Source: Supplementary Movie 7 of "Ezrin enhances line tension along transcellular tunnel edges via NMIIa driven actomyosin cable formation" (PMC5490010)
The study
The authors treat human umbilical vein endothelial cells (HUVECs) with the bacterial toxin exoC3, which inhibits RhoA. This makes holes called transendothelial cell macroaperture (TEM) tunnels open through single cells. They combine microscopy, laser cutting and a physical model to ask what controls tunnel size.

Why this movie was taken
It is part of the tests of non-muscle myosin II (NMII). The cell was treated with NMII siRNA for 24 h and then exoC3 (100 µg/ml) for 24 h. It expresses LifeAct-GFP, which labels F-actin (shown in white; brighter means more signal). The TEM is the round black hole inside the cell. A two-photon laser (805 nm) is used to cut at the TEM edge; the printed label says the ablation comes after 2 s. Single panel, one frame every 2 s, with a min:s clock at top left running from 00:00 to 07:58 (240 frames). Scale bar 10 µm.

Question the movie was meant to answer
After laser ablation at the TEM edge in an NMII-depleted cell, what happens to the size and shape of the TEM and to the F-actin around it over the following minutes?

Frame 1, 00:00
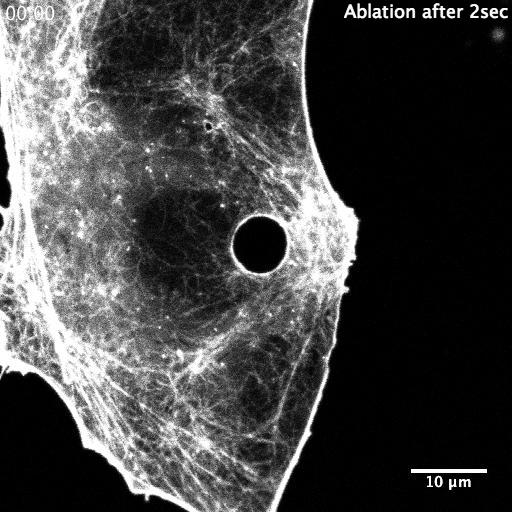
This endothelial cell holds a transendothelial tunnel, a place where its upper and lower membranes have fused so that a hole runs through the cell without killing it. Normally RhoA drives actomyosin contraction that keeps an endothelial cell thick and tensed. With RhoA inhibited by exoC3 the cell spreads and thins, and in earlier work membrane tension then pulls such holes open, much as a dry patch grows in a liquid film, until resistance at the rim balances it. Here the tunnel, about 7.5 µm wide, is nearly circular and sharply outlined by a thin, continuous LifeAct-labelled F-actin ring, as expected if pull and line tension are close to equal all around it. Because NMII has been knocked down, the ring has probably formed with little myosin, though depletion cannot be judged from this frame.

The surrounding cell is not stripped of actin: a fine meshwork, residual bundles and smooth, concave, actin-rich free edges remain, with a dense actin patch between the tunnel and the nearby cell margin. A roughly 1 µm dark spot beside an actin bundle may be a nascent tunnel or a vesicle.

Cutting the rim will test whether the F-actin ring is what holds the tunnel at this size.

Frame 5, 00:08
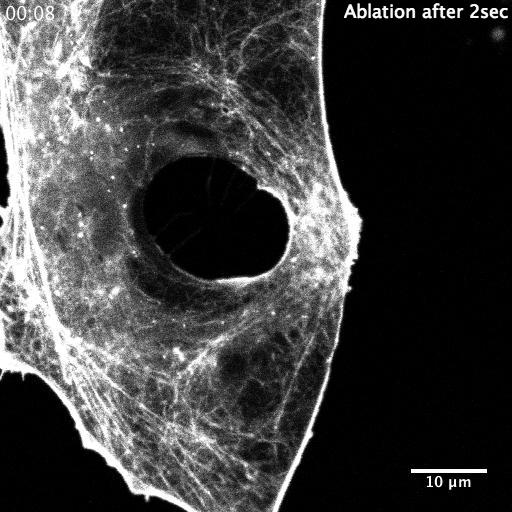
The F-actin ring was load-bearing: once the laser cuts it on the side facing the cell interior, the tunnel bursts open, widening from about 7.5 to 14 µm within roughly 2 s, then more slowly to about 19 µm. This speed favours elastic release of stored tension plus dewetting over new actin assembly or motor activity, with NMII presumably low.

Opening is lopsided. The tunnel advances into the neighbouring actin-poor region, probably the thinnest and least resistant part, while the side next to the dense actin patch barely moves. The old ring survives there as a bright arc ending in a kink, with bright actin gathered along the opposite end, probably recoiled cable. The new edge carries only a faint line, so it probably resists weakly. Fine strands left across the hole are probably retraction fibres still stuck to the substrate.

Nearby bundles are displaced and the concave free margin beside them bows outward by up to about 2.4 µm, starting in the same 2 s as the burst, consistent with cell-wide tension release. The small dark spot shrinks, fitting a nascent tunnel relaxing closed.

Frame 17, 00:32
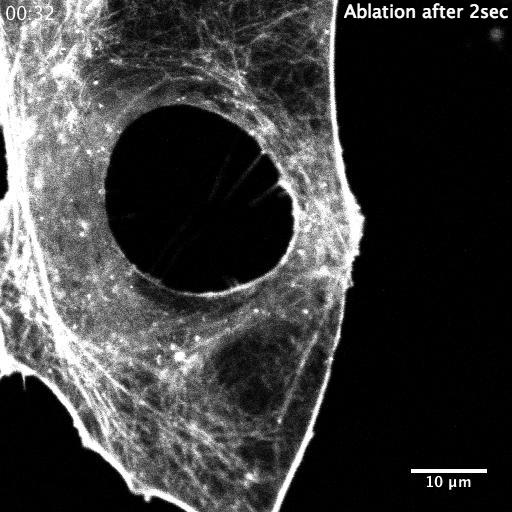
The tunnel keeps opening but more slowly as pull and resistance draw closer to balance. It grows from about 19 × 16 to 25 × 25 µm, nearly doubling in area, with the fastest advance in the first 4 s; it has not yet stopped. This slowing fits viscous relaxation with falling membrane tension.

The opening rounds up as the kink beside the old arc flattens, as line tension would produce. The rim still advances mainly away from the dense actin patch, which pins the opposite side. It has consumed much of the actin-poor border and pushed nearby bundles into arcs parallel to the edge. The free margin moves out about another 1.5 µm, so the cell is still spreading.

No strong new cable is evident on the advancing edge, while the formerly thick actin opposite has thinned into a more even line, probably stretched or redistributed. Radial strands now run from the rim near the kink into the hole, strengthening the retraction-fibre reading; they may locally hold the edge back.

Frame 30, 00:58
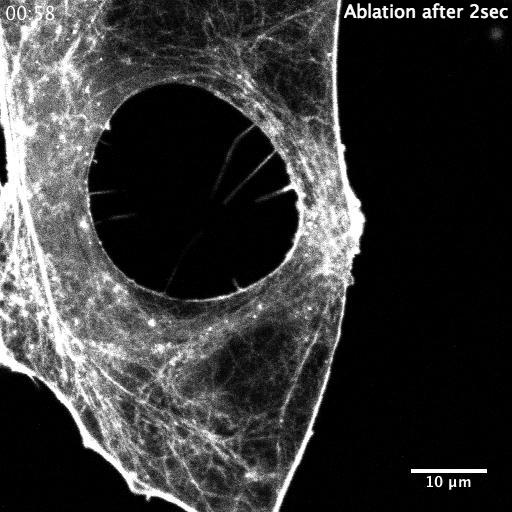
The tunnel keeps opening without pausing, though more slowly, as pull and resistance draw closer. It widens from about 25 to 28-29 µm, adding roughly 28% to its area: about 6 µm² per second in the first 14 s, then a steady 3.6 µm² per second to the end of the interval. Pull therefore still exceeds resistance. The rim advances mainly away from the dense actin patch, where it shifts by less than 1 µm.

A thin LifeAct line studded with small puncta can now be followed along the previously almost bare advancing side. Much of this is clearer focus from 00:42, and the line then stands out more because the cytoplasm behind it dims, not because the line itself brightens. F-actin probably does outline most of the rim, perhaps as cortical filaments swept up by the edge, but the frames give no sign that a strong ring is being rebuilt here.

New strands lengthen behind the retreating edge while their inner tips stay put, firmly supporting substrate-anchored retraction fibres. One bends midway, probably at a second adhesion, and short tethers slightly distort the rim.

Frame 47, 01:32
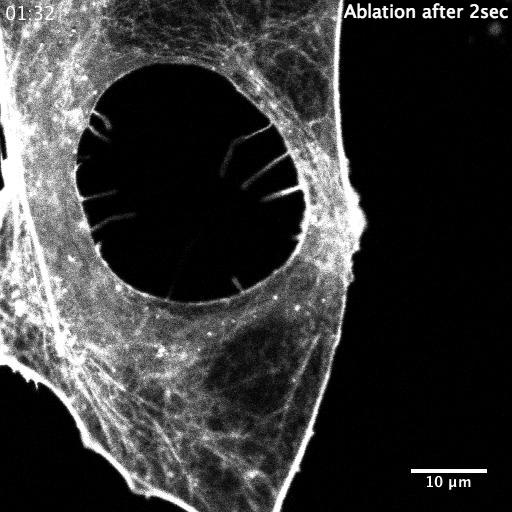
The tunnel still opens at the rate it had just before 00:58, about 3.6 µm² per second, going from about 28 × 29 to 30 × 31.5 µm and adding roughly 20% to its area. Residual pull still exceeds the resistance of the thin F-actin line along the rim, so if that line restrains the tunnel, it has not yet slowed it further. The outer margin barely shifts, suggesting that the tunnel gains room by displacing or compacting cytoplasm rather than by cell spreading.

Resistance remains uneven. The rim advances up to about 2.8 µm into the actin-poor side but about 1 µm or less beside the dense patch, and it flattens along a neighbouring actin bundle, which probably acts as a stiff local barrier.

Some retraction fibres lengthen as the rim leaves fixed tips, including new ones where bright puncta sat. Two longer fibres instead lose about 3 µm of LifeAct signal from their inner ends, from tip detachment, actin loss or bleaching, while the bend in one stays put, supporting a second adhesion.

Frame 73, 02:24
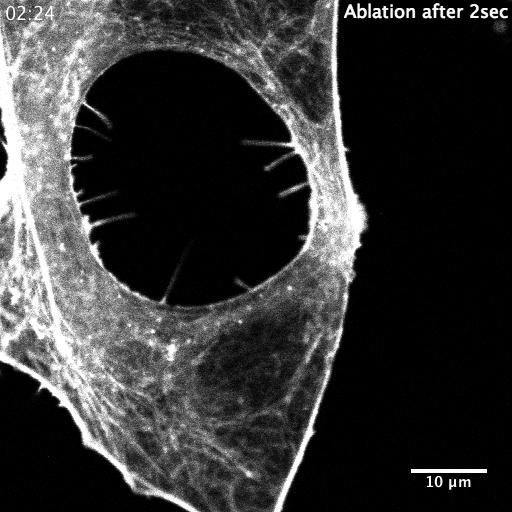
The tunnel is still creeping open, at about half its earlier rate: it goes from about 30 × 31.5 to 31.5 × 34 µm, adding roughly 13% to its area in 52 s. The creep is uneven. Between about 01:48 and 02:08 the far end moves only about 0.1 µm, then it starts moving again, so resistance probably yields in steps rather than smoothly matching the pull. Over the interval the rim advances most, nearly 2 µm, at the end beyond the neighbouring actin bundle. The bundle itself yields, displaced outward by 1-2 µm as the flattened rim rounds, so it is a compliant barrier rather than a fixed one. The outer margin does not expand, so the cytoplasmic bridge beside the bundle narrows.

The retraction fibres separate into two behaviours. On the side away from the dense patch, tips stay fixed while the rim retreats, and LifeAct puncta brighten at their bases, probably local actin assembly or gathering at anchored points. Beside the patch, the bent fibre goes slack and swings straight within about 20 s, so its tip has released; the tip then settles within about 1 µm of the former bend, so whether the second adhesion also let go is unclear. The tips of its neighbours follow the rim, so these have probably detached.

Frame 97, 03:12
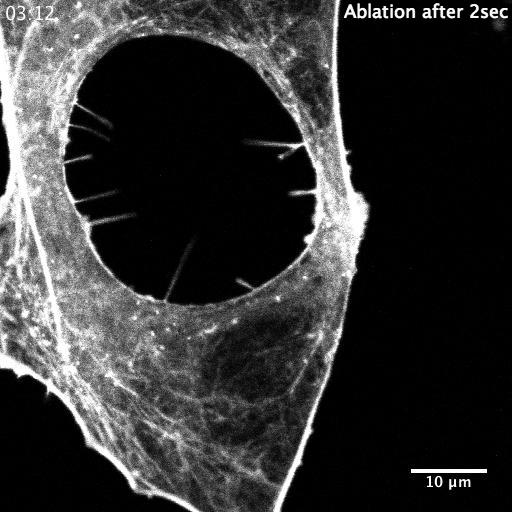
The tunnel is still not in balance, and on average it opens as fast as in the previous interval. It grows from about 31.5 × 34 to 33.5 × 36 µm, roughly 10-11% more area in 48 s. About half of this comes as a burst before 02:50, after which the rim slows again, as if a local restraint had given way. The end beyond the neighbouring bundle advances nearly 2 µm and the bundle side about 1 µm, while the opposite end has stalled. That stalled end borders a large actin-poor oval, perhaps the nucleus, whose thickness could resist the rim, though the actin line along the rim could also hold it.

Ahead of the advancing end, F-actin lies in arcs parallel to the rim, probably cortical filaments compacted as the edge pushes in. The outer margin stays put, so the bridge beside the bundle thins from about 6 to 5 µm. Several actin clumps on the side away from the patch flatten into a smoother line, so they were transient local accumulations rather than steady cable growth.

Fibre tips on that side remain fixed, while two shorter fibres near the patch shift with the rim and shorten, supporting their detachment.

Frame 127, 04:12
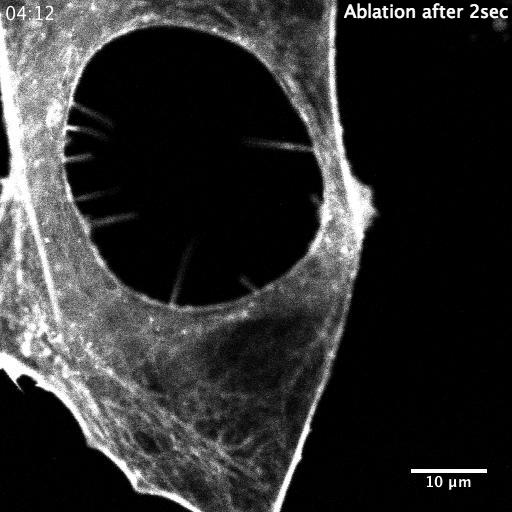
The tunnel is slowing but still creeps open, from about 33.5 × 36 to 34.5 × 37 µm, roughly 7% more area in 60 s, as residual pull fades against rim resistance. The end beyond the neighbouring bundle still advances most, about 1.3 µm, while the rim bordering the actin-poor oval yields less than 0.5 µm and the side opposite the patch is now stationary. The bridge beside the bundle loses about another 1 µm.

The dense patch is losing its compact form. Its inner part dims as the rim beside it retreats about 1 µm, while an actin-rich lobe extends about 1 µm beyond the free margin, whose actin line still runs straight at its base. That layout fits local protrusion, probably a ruffle, better than the whole region slipping on its adhesions. Two short fibres there vanish or shrink to a stub, as expected after detachment. The long fibre nearby, which swung straight earlier, keeps its tip and lengthens at its base, so it is now anchored, either at the old bend or again.

No thick ring cable forms. Farther into the cell, the straight bundle's end fades back several micrometres and actin puncta gather into larger clumps, possibly cortical remodelling, although a focus shift may contribute.

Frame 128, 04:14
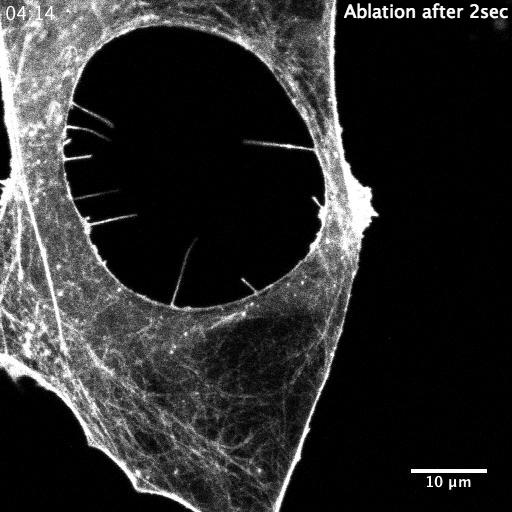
The tunnel itself does not measurably change in these 2 s: it stays near 34.5 × 37 µm, and the fibre tips keep their positions. Nearly all LifeAct structures sharpen together, too fast and too widespread for actin assembly, so this is a refocus, probably toward the substrate.

The clearer view shows a thin F-actin line around the rim, with small clumps and spikes at some fibre bases and beside the dense patch, but no thick cable. The fibres become crisp in the same plane as the straight bundle, supporting their attachment near the substrate. Fine filaments also cross the actin-poor oval, so this region keeps a sparse basal network, compatible with a nucleus above it.

The straight bundle again extends about 4-5 µm farther and the large clumps resolve into smaller puncta, so the remodelling suggested at 04:12 was mainly focus drift. The smoothing of rim clumps noted at 03:12 may be partly the same effect.

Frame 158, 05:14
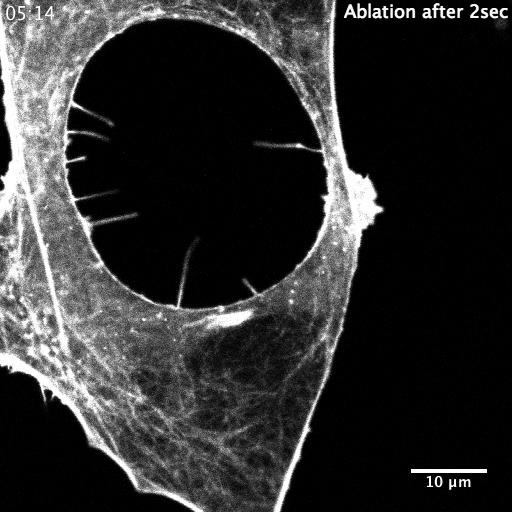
The tunnel is close to balance, with residual opening confined to its still-yielding side. It grows only from about 34.5 × 37.5 to 35 × 38.5 µm, roughly 4% more area in 60 s. The end beyond the neighbouring bundle and the bundle side each advance about 1 µm, thinning the bridge to about 3 µm, while the opposite rim holds.

Meanwhile, a faint streak between the stationary rim and the actin-poor oval thickens progressively into a bright F-actin band about 6 µm long. Its local growth suggests actin assembly or bundling at the probable nuclear border, although a dorsal membrane fold is possible. It lies off the rim, so it is not a rebuilt rim cable and need not explain the balance.

Beside the dense patch, rim clumps smooth into a thin line, while the lobe outside the free margin advances about 1 µm by 04:48, bearing thin, filopodium-like spikes, and then begins to draw back. This fits active actin-based protrusion. The long fibre there develops a bright bead, and its tip retracts about 1.3 µm, so the anchorage noted at 04:12 is probably now failing.

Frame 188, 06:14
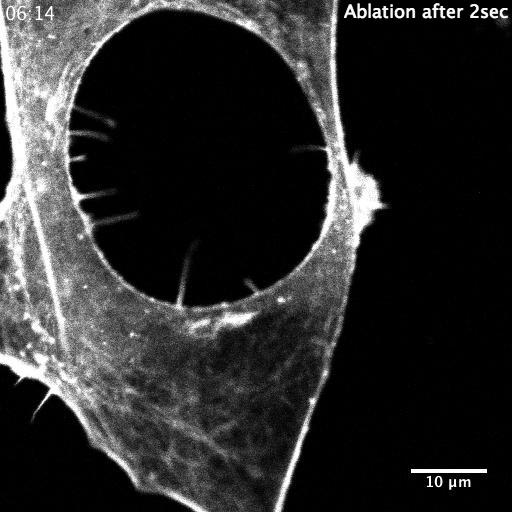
The tunnel's far end keeps creeping outward at about the same rate as in the previous minute, so full balance has not been reached. The tunnel grows from about 35 × 38.5 to 35 × 39.5 µm, or only 2-3% more area, because the anchored-fibre side now holds or moves inward by about 0.4 µm. The end beyond the neighbouring bundle advances about 1.2 µm and the bridge thins to roughly 2 µm, while the rim near the actin-poor oval holds.

The long fibre beside the dense patch now shortens steadily, from about 9 to 5 µm, as its bead travels into the rim. This confirms that its anchorage failed; the cell is probably reabsorbing fibre membrane and actin. Opposite, fibre tips stay fixed while LifeAct-rich cones thicken at two bases, probably actin gathering at loaded tethers.

The F-actin band by the oval spreads into a ragged, looped shape, making a dorsal ruffle or fold more plausible than a straight bundle. The fading basal network probably reflects focus drift. The lobe by the patch draws back about 1 µm by 05:48 and then pushes out again, and a spike on the far free margin lengthens to about 4-5 µm, so cycles of actin-based protrusion persist.

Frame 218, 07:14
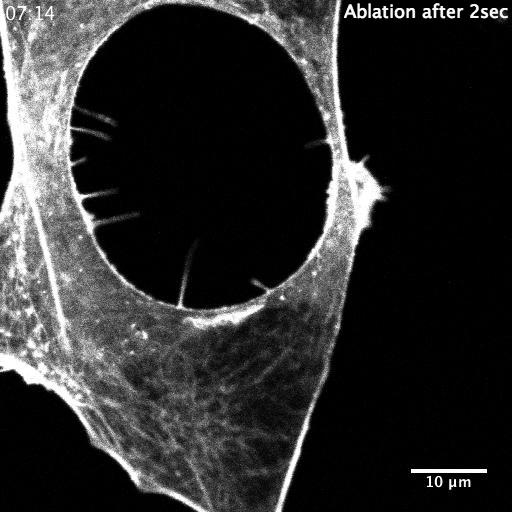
The tunnel is near mechanical balance but not at it: it goes from about 35 × 39.5 to 35 × 40 µm, roughly 2-3% more area in 60 s. The end beyond the neighbouring bundle still gives about 0.9 µm, while the anchored-fibre side moves inward about 0.3 µm with its fibre tips in place. Pull and resistance are thus nearly matched overall, but one side still yields as the other edges inward. The bridge holds at about 2 µm.

The F-actin band by the oval changes most. Its ragged loops condense into a smoother arc about 10 µm long, and the gap to the rim narrows to about 1 µm. It stays a separate structure behind the rim. It might come to reinforce the rim locally, but it follows the slowing and so cannot have caused it.

Beside the dense patch, the failed fibre shortens further, from about 5 to 3 µm, while another short fibre slides about 1 µm along the rim. The spike on the far free margin swings over, folds back and is gone within about 40 s, so it was a transient, unanchored protrusion.

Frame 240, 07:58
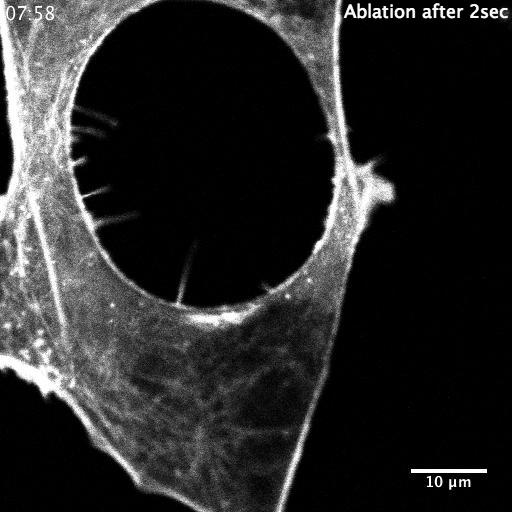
The tunnel is still creeping at the end rather than fully stopped. Near 35 × 41 µm, it gains about 2% in area in 44 s, about the same rate as in the previous two minutes. The far side still advances about 0.8 µm, reaching the edge of the view, while the anchored-fibre side edges inward about 0.3 µm. The cut has enlarged its area roughly 25-fold, with no overall closure. A thin F-actin line bounds it, more distinct against the cytoplasm than in the first minute although the cell as a whole has dimmed, so F-actin has probably gathered slowly at the rim without making a thick cable. Fading tension and rim resistance probably share in the slowing, but this movie alone cannot assign the outcome to NMII loss.

The narrow bridge thins slightly, to about 1.5 µm, but stays intact. Beside it, the dense patch pushes its actin-rich lobe about 1 µm farther outward, so local protrusion continues.

The failed fibre shrinks to a stub of about 1 µm, and its sliding neighbour also shortens. Opposite, most tips stay fixed, but one fibre swings and loses about 1 µm, probably releasing. The F-actin band stays about 10 µm long and about 1 µm behind the rim; the paler basal network probably reflects focus drift.

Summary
RhoA inhibition by exoC3 relaxes and spreads the endothelial cell. In earlier work, membrane tension then opens tunnels through such cells until tension relaxes and an actin bundle builds up around the rim [PMC10959525]. Here, at 00:00, a thin F-actin ring bounds a nearly circular tunnel about 7.5 µm wide. Cutting the ring releases that restraint: the tunnel reaches about 14 µm within roughly 2 s, 19 µm by 00:08 and 28-29 µm by 00:58, fast enough to favour stored tension over new actin assembly.

Opening then slows unevenly to a creep, nearly halting around 01:48-02:08 and resuming, and reaches about 33.5 × 36 µm at 03:12, 35 × 38.5 µm at 05:14 and 35 × 41 µm at 07:58. The rim advances mainly into actin-poor cytoplasm, while the region beside the dense actin patch resists at first and yields later. At the end the far side still advances slowly while the side with anchored fibres edges inward. The slowing probably reflects falling tension and rim resistance together.

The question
After ablation the tunnel's area grows about 25-fold, more than half of it within the first minute; it neither closes nor fully stops by 07:58. Its shape goes from circular to lopsided at 00:08, nearly round by 00:58, then a smooth oval. The cut F-actin ring loses continuity. A thin line can be followed along most of the rim by 00:58, partly because focus improves, and it becomes more distinct by about 06:20 even though the cell dims. No thick continuous cable forms; a bright local band appears from about 05:14, but behind the rim.

The movie answers clearly for size and shape (00:00, 00:58, 07:58), and partly for F-actin, because focus changes repeatedly. It cannot attribute the outcome to NMII loss: it shows one cell without a measure of depletion. In the paper's Supplementary Movie 3, an edge cut in an exoC3-treated cell without NMII siRNA enlarges the tunnel nearly 5-fold in about 48 s, against about 13-fold here, and a cut outside the tunnel edge enlarges it only about 10%. The direction fits a restraining role for the ring and weaker restraint after NMII loss, but these are single cells.

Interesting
The rim leaves thin LifeAct-positive fibres whose tips mostly stay put on one side, while those beside the dense patch release and are taken back. They are probably retraction fibres that locally tether the rim. I am fairly confident of the anchorage, less so of the load. Imaging an adhesion marker and cutting single fibres would test both.

An F-actin band grows by 05:14 beside an actin-poor oval that may be the nucleus, and by 07:14 lies about 1 µm behind the rim, where it stays. It could be local reinforcement or a compressed dorsal ruffle; I have low confidence in either. Z-stacks with nuclear and membrane labels, plus Arp2/3 or formin inhibition, would separate them.

The cytoplasmic bridge between the tunnel and the free margin thins to about 1.5 µm without breaking, while the dense patch beside it pushes out a spiked lobe that advances, draws back and advances again. Actin bundles along the two edges may make the bridge resistant; the cycling and spikes favour active protrusion, though displaced cytoplasm may help feed the lobe. I have moderate confidence in both. Cutting the bridge and imaging a cytoplasmic volume marker with Arp2/3 inhibition would test these ideas.

